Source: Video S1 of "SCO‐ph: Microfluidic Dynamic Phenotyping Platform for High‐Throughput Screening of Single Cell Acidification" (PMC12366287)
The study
The authors enclose EL4 mouse lymphoma cells in water-in-oil droplets (about 60-65 µm across) with a pH probe that cannot enter cells, hold the droplets in a microwell array, and follow the pH of each droplet over time.

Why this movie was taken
It illustrates the cell-tracking step of the image analysis. Left panels: GFP channel, cells stained with Calcein AM and encapsulated with 10 µM oligomycin A ("Hyperglycolysis"). Right panels: DAPI channel, cells stained with CellTrace Violet, no oligomycin ("Untreated"). The two droplet types were mixed before loading. Each row is one location (Position #1, top; Position #2, bottom), showing the same three droplets in both channels. Coloured outlines and tracks come from the Fiji Particle Tracker. Text under droplets gives the class assigned in that channel (multi cell, single cell, empty). The pH signal is not shown. Widefield, 10x objective; clock 0 to 3 h, apparently one image per 5 min. No scale bar.

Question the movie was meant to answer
What does the tracking program detect in each droplet and channel, and how do the detected objects behave over time?

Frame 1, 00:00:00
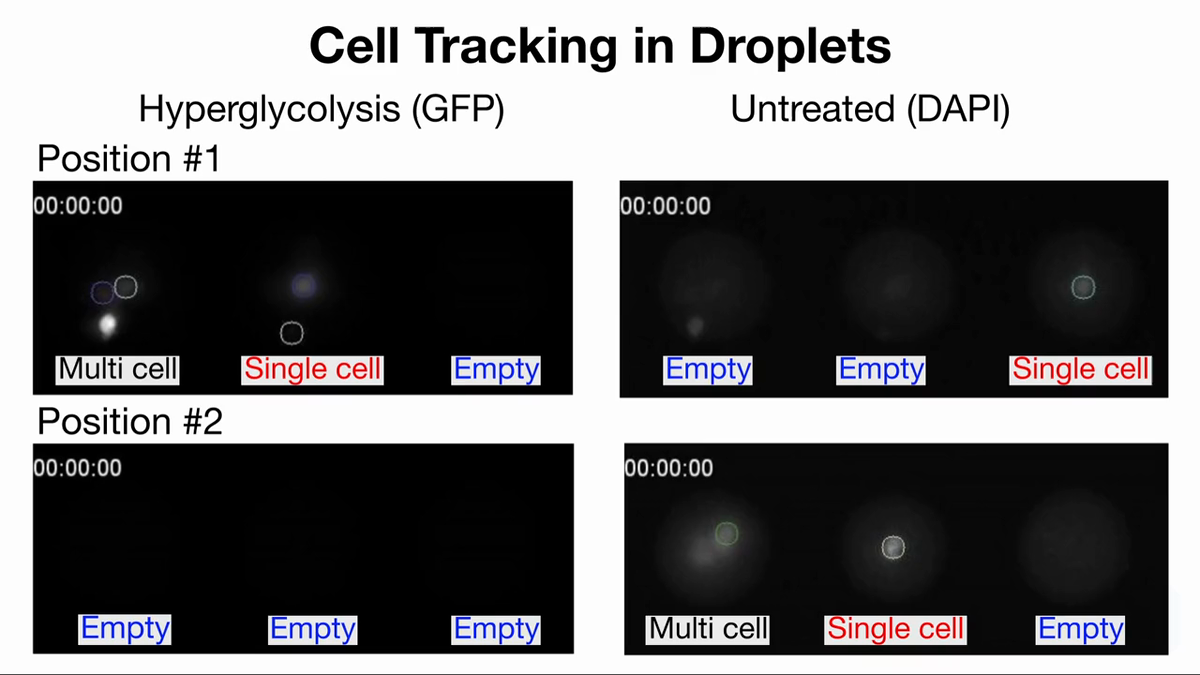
Each droplet is a tiny sealed culture in which a lymphoma cell must live with the acid it makes. EL4 cells, like other proliferating lymphocytes, ferment much of their glucose and export lactate with protons, and the small aqueous volume, enclosed by oil, keeps that acid near the cell, where the excluded probe can report it. Oligomycin blocks mitochondrial ATP synthase, so treated cells should raise glycolysis to replace lost ATP; this movie shows only which cells are where, not pH. Calcein, released by esterases and held by an intact membrane, marks treated cells; CellTrace Violet, bound to cell proteins, marks untreated ones.

At the start, Position #1 holds calcein-positive cells in two droplets and a CellTrace cell in the third, while Position #2 holds only CellTrace cells, in two of three droplets. Position #2's shared droplet already shows two regions: a compact outlined cell and, about 16 µm away, a broader blurred glow without an outline, probably one or more cells out of focus. The brightest calcein cell also has no outline, although two faint neighbouring spots do. In the middle "single cell" droplet, the calcein cell is outlined, and a second outline at the edge holds almost no calcein but matches a faint DAPI spot, perhaps a dim cell or debris. Detection therefore does not simply match cell number here. The bright calcein cell has a dim counterpart in DAPI, probably spectral bleed-through, and that droplet is still called empty there. One frame cannot show viability loss, movement or acidification.

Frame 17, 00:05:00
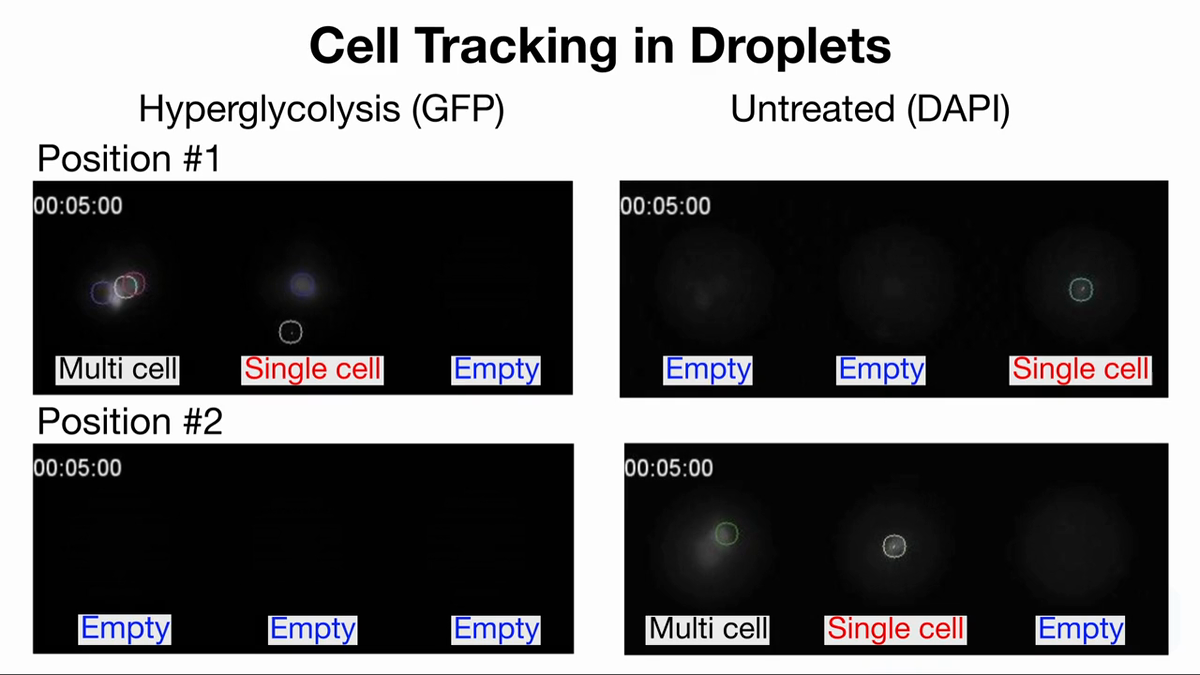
The brightest oligomycin-treated cell in Position #1's multi-cell droplet has shifted roughly 15 µm, more than a typical lymphocyte diameter, from near the droplet edge to beside its fainter companions. Its dim DAPI counterpart makes the same shift, supporting bleed-through from this calcein-positive cell. Lymphocytes crawl poorly without a surface to grip, so the cell was probably carried by fluid or droplet motion, or settled along the curved wall toward the droplet's low point; one five-minute step cannot separate these.

The cell is also dimmer and blurrier, most simply because it left the focal plane. Some dye leakage is possible, but the glow stays local, so membrane failure is not shown. A third outline now overlaps one of the earlier two, yet none is centred on the brightest signal.

The other labelled cells barely move. CellTrace signals dim slightly along with the empty droplet's background, which argues against a cell-specific loss. All classes are unchanged.

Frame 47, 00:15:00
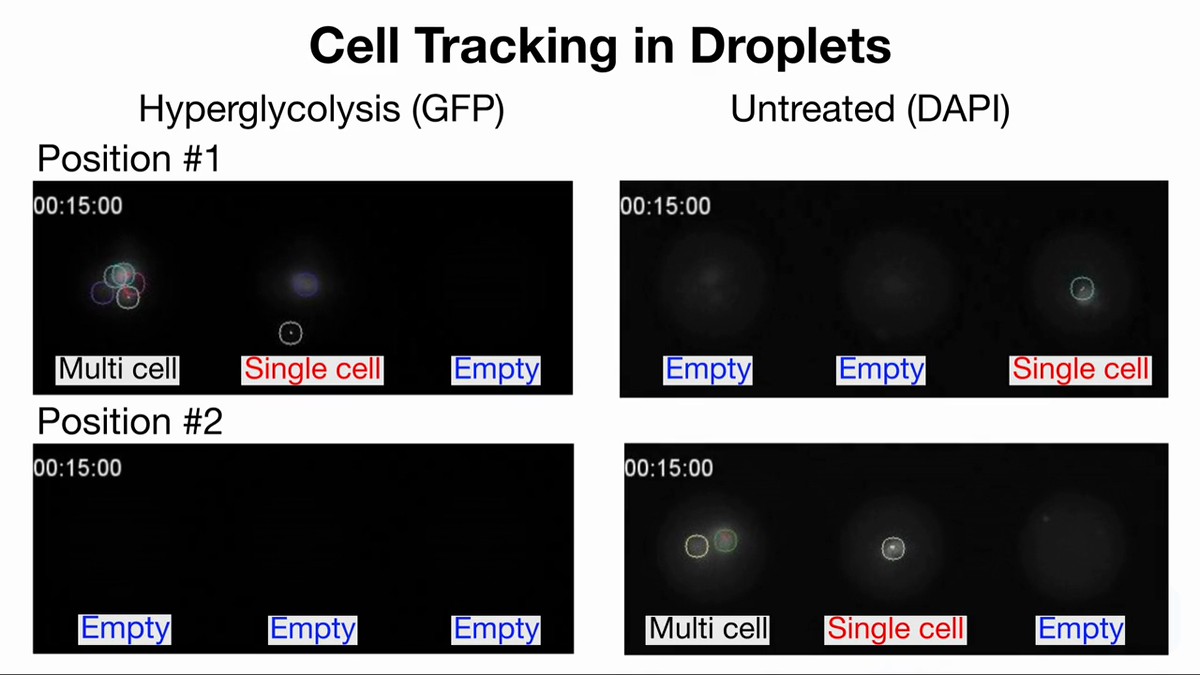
The cells sharing droplets are still rearranging, while cells alone in a droplet stay nearly in place. In Position #1, the bright calcein-positive cell moves roughly a cell diameter within the group during the first five minutes, then shifts little; its dim DAPI counterpart follows, further supporting bleed-through. In Position #2's multi-cell droplet, the blurred CellTrace glow that lay beside the outlined cell from the start spreads at 10 minutes into two dim patches flanking that cell. By 15 minutes the signal is sharper and two neighbouring objects are outlined, the left one weakly labelled. This fits at least two cells, one of them first out of focus, changing depth and position. Division is not needed to explain it, and no constriction is seen. Settling, droplet flow and collisions could all contribute, and crawling is not needed.

The tracker now outlines the bright calcein cell, but its droplet holds about five overlapping outlines, some over little signal. They probably include retained or fragmented tracks, so the third outline noted earlier need not have been another cell.

The "multi cell" label in Position #2 preceded the second outline, so class probably draws on the whole series. Local calcein signal persists, giving no clear sign of membrane failure.

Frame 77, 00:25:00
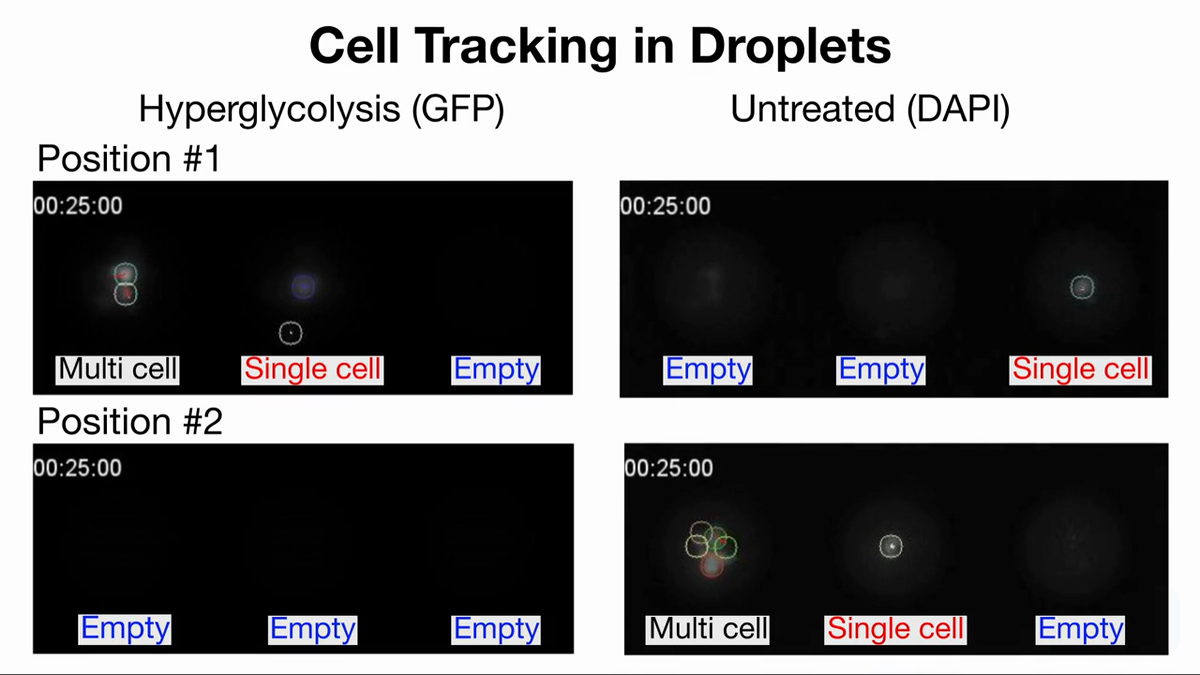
In Position #2's multi-cell droplet, the brightest CellTrace signal passes from the right of the group to the droplet's lower side. It stays within about 4 µm of its place until 20 minutes, with a smaller patch beside it, then lies about 12 µm away at 25 minutes. One cell carried by internal flow or droplet rotation, perhaps with settling, could do this; so could one cell leaving focus while another enters it. Active crawling is not needed. Outlines grow from two to four and then five, but by 25 minutes most lie over little signal, so they do not show division. The several patches seen at 10 and 20 minutes still favour at least two cells here.

In Position #1, outlines in the oligomycin-treated group fall to two by 25 minutes. The dim DAPI signal now also shows two adjacent lobes, supporting at least two calcein-positive cells side by side, and the lost outlines were probably tracking fragments rather than cells lost. Calcein remains local, with no clear sign of lysis. Cells alone in droplets barely move.

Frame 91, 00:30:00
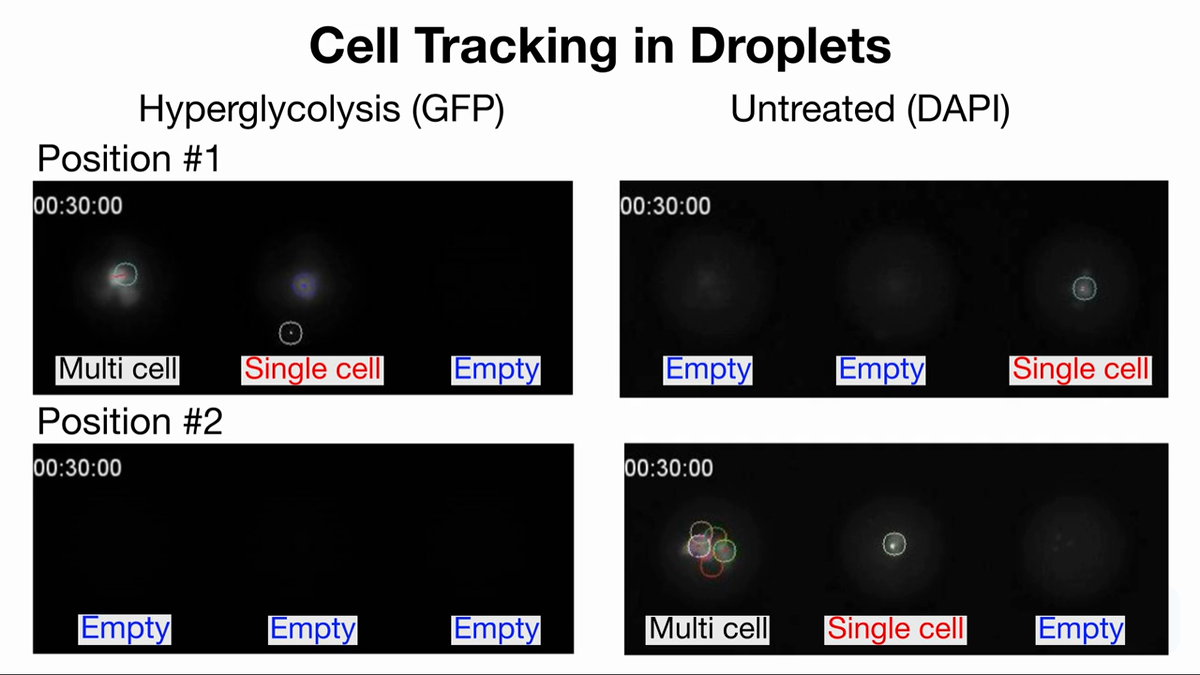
In Position #2's multi-cell droplet, the CellTrace signal now fills two outlines at once, about 14 µm centre to centre, while the lower outline that held the glow five minutes ago is almost dark. Two untreated cells probably lay partly stacked along the viewing axis and have been carried apart by droplet flow or rotation. This is the clearest sign so far of at least two cells, in line with the separate patches seen in the first fifteen minutes. Division remains a poor explanation, because no constricting cell is seen. The emptied outlines confirm that a marker can stay where no cell remains.

In Position #1, the oligomycin-treated group brightens and shows at least two lobes, yet keeps only one outline, set off from the brightest part. The tracker is therefore now undercounting these cells. The solitary calcein-positive cell brightens by about a third in the same step, so the change is probably in imaging, illumination or focus, rather than in these cells. Calcein staying local gives no sign of lysis. Cells alone in droplets shift by only a few micrometres, so motion remains greatest in shared droplets.

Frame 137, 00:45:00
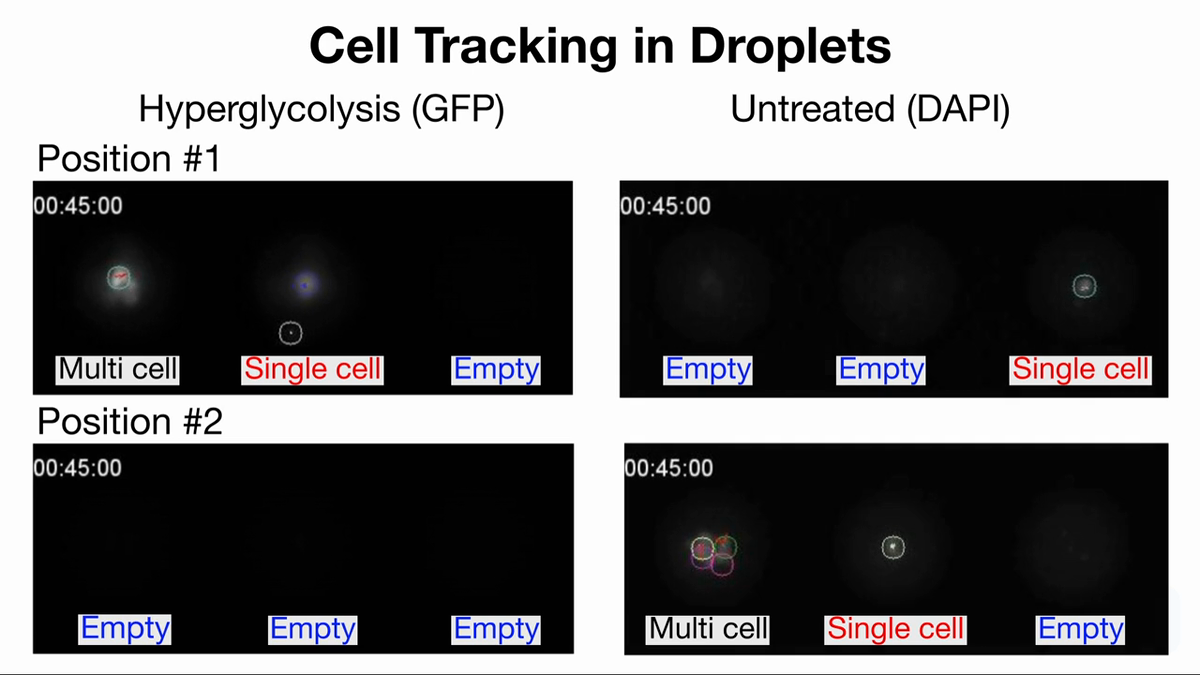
In Position #2's shared droplet, the untreated cells keep changing places without spreading through the droplet. CellTrace signal lies in separate upper and lower patches at 35 minutes. By 40 minutes it has shifted to neighbouring left and right patches, with some glow below the left one, and by 45 minutes the left patch dominates and the rest has dimmed. Separate patches recurring over several time points support at least two cells. Their back-and-forth steps, about a cell diameter each, fit loose cells carried by flow or droplet rotation and pooling near the low point. The late dimming also affects the solitary CellTrace cell and the empty droplet, by roughly a third, so it is mainly a change in the whole DAPI image and says nothing about dye lost from cells.

In Position #1, the oligomycin-treated group has almost stopped rearranging. From 35 minutes its one outline sits on the brightest cell, correcting the earlier offset, but the fainter neighbouring lobe remains uncounted. Calcein stays local, so lysis is still not evident. Cells alone in droplets hardly move, and classes are unchanged.

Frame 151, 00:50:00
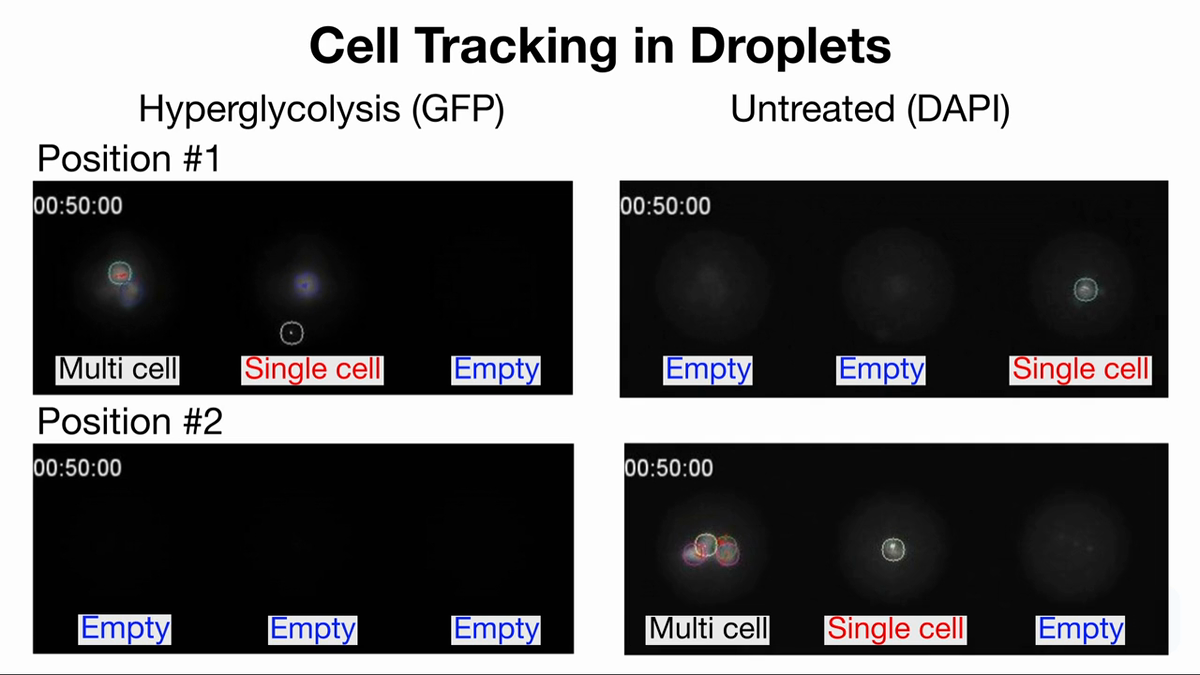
In Position #2's shared droplet, the untreated cells have spread into a short row. CellTrace signal now lies in a left patch, a dimmer middle one and a right one, with about 19 µm between the outer two. Two lymphocytes are hard to deny at that spacing, and the middle patch may be a third cell, previously hidden by stacking, or blur from its neighbours. Flow or droplet rotation probably slid them apart. The right patch carries two overlapping outlines, so outlines still exceed likely cells.

In Position #1, the oligomycin-treated group's lower lobe regains an outline, so the neighbour I called uncounted is now detected although the group has dimmed. Calcein stays local, giving no clear sign of lysis. The solitary CellTrace cells look more diffuse but stay nearly in place, suggesting a slight focus change. DAPI haze rises even in droplets classed empty, so it is probably background rather than dye lost from cells.

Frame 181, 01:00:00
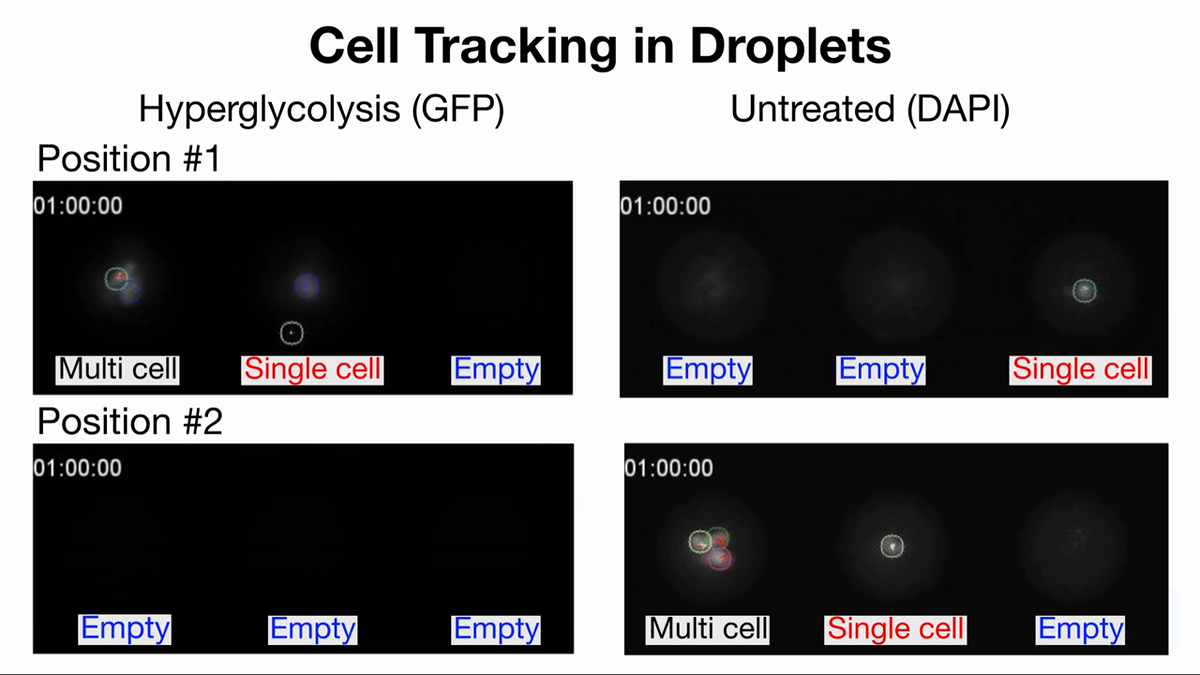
In Position #2's shared droplet, the untreated cells fold from a row into a compact triangle. The CellTrace glow first spreads beyond the outlines, above and below them, then by 60 minutes settles into three patches, each outlined, with neighbouring centres about 10-15 µm apart, roughly a lymphocyte diameter. This strengthens the case that the middle patch was a third cell rather than blur, and outlines no longer clearly exceed likely cells. Flow or droplet rotation, with the curved floor gathering the cells, probably packed them together; whether they also adhere cannot be told. Unstacking explains the third patch more simply than division, since no constricting cell is seen.

In Position #1, the oligomycin-treated group keeps two outlines, which shift a few micrometres, while a third calcein patch appears above and between them without an outline. The dim DAPI counterpart remains lobed, so a third cell may be emerging from behind the pair and going uncounted. The solitary calcein cell looks more diffuse, but its signal stays local, consistent with defocus and giving no clear evidence of lysis. Solitary CellTrace cells barely move.

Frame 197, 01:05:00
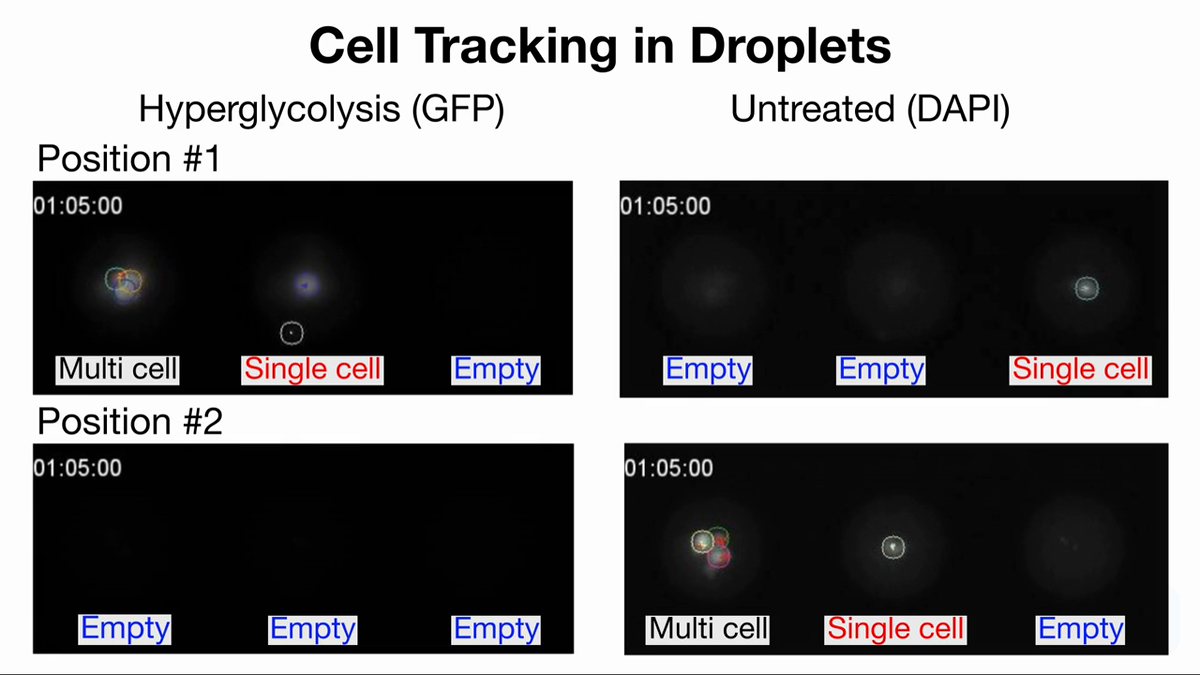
In Position #1's shared droplet, the oligomycin-treated cells draw into a tighter cluster. The unoutlined calcein patch above the pair at one hour is gone, and the brightest calcein now lies lower, among the outlines. The cell there probably slid or settled a few micrometres against its neighbours. A third outline appears only about 8 µm from the left one, less than a typical lymphocyte diameter. It may be the neighbour I called missed, now detected and partly overlapping in depth, or a second detection of the same cell.

Both calcein-positive droplets also show a slightly wider faint haze. Out-of-focus light is the simplest reading, since bright local cores persist; slight dye leakage cannot be excluded, but lysis is not shown.

In Position #2, the untreated cells keep their triangle, the first arrangement to last from one frame to the next. The left cell brightens and some glow extends below the lowest, probably through changes in depth. Solitary cells barely move, and classes are unchanged.

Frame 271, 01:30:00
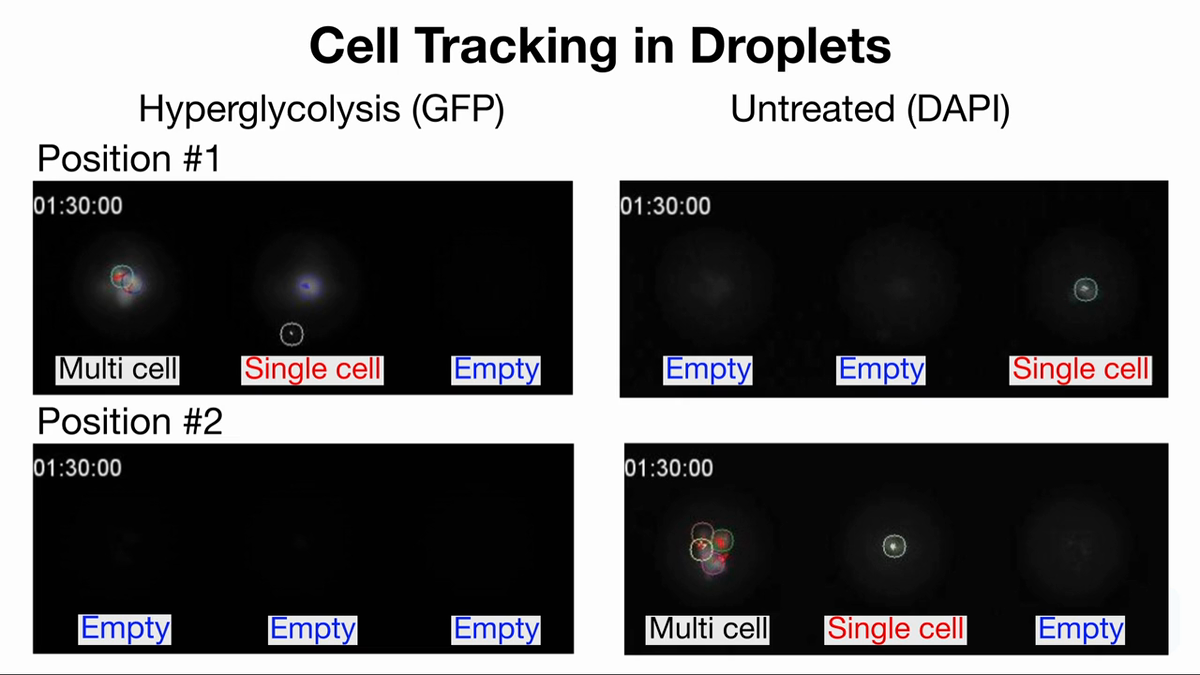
In Position #2's shared droplet, the untreated cells hold their triangle for about ten minutes, then rearrange again. From 80 minutes a fourth outline sits about a cell radius to a diameter above the left cell, with weak CellTrace signal inside it. By 90 minutes the four outlines form a loose cluster, the lowest having shifted inward. A fourth cell may have slid out from a stack, but the faint signal and overlap also fit a second detection of the left cell. No constricting cell is seen, so division is not supported. The repeated loosening suggests the cells are packed together rather than firmly adherent.

In Position #1, the third outline slides over the lower one and lasts until 80 minutes; two outlines remain at 85. By 90 minutes the oligomycin-treated cells have opened into three calcein patches: upper and right ones, both outlined, and a lower one that is not. Three cells are now the likeliest reading, unstacked by flow or droplet rotation, with one missed by the tracker. Both calcein-positive droplets brighten together in the last step, which fits focus or illumination better than dye loss. Solitary cells barely move, so droplet position is stable.

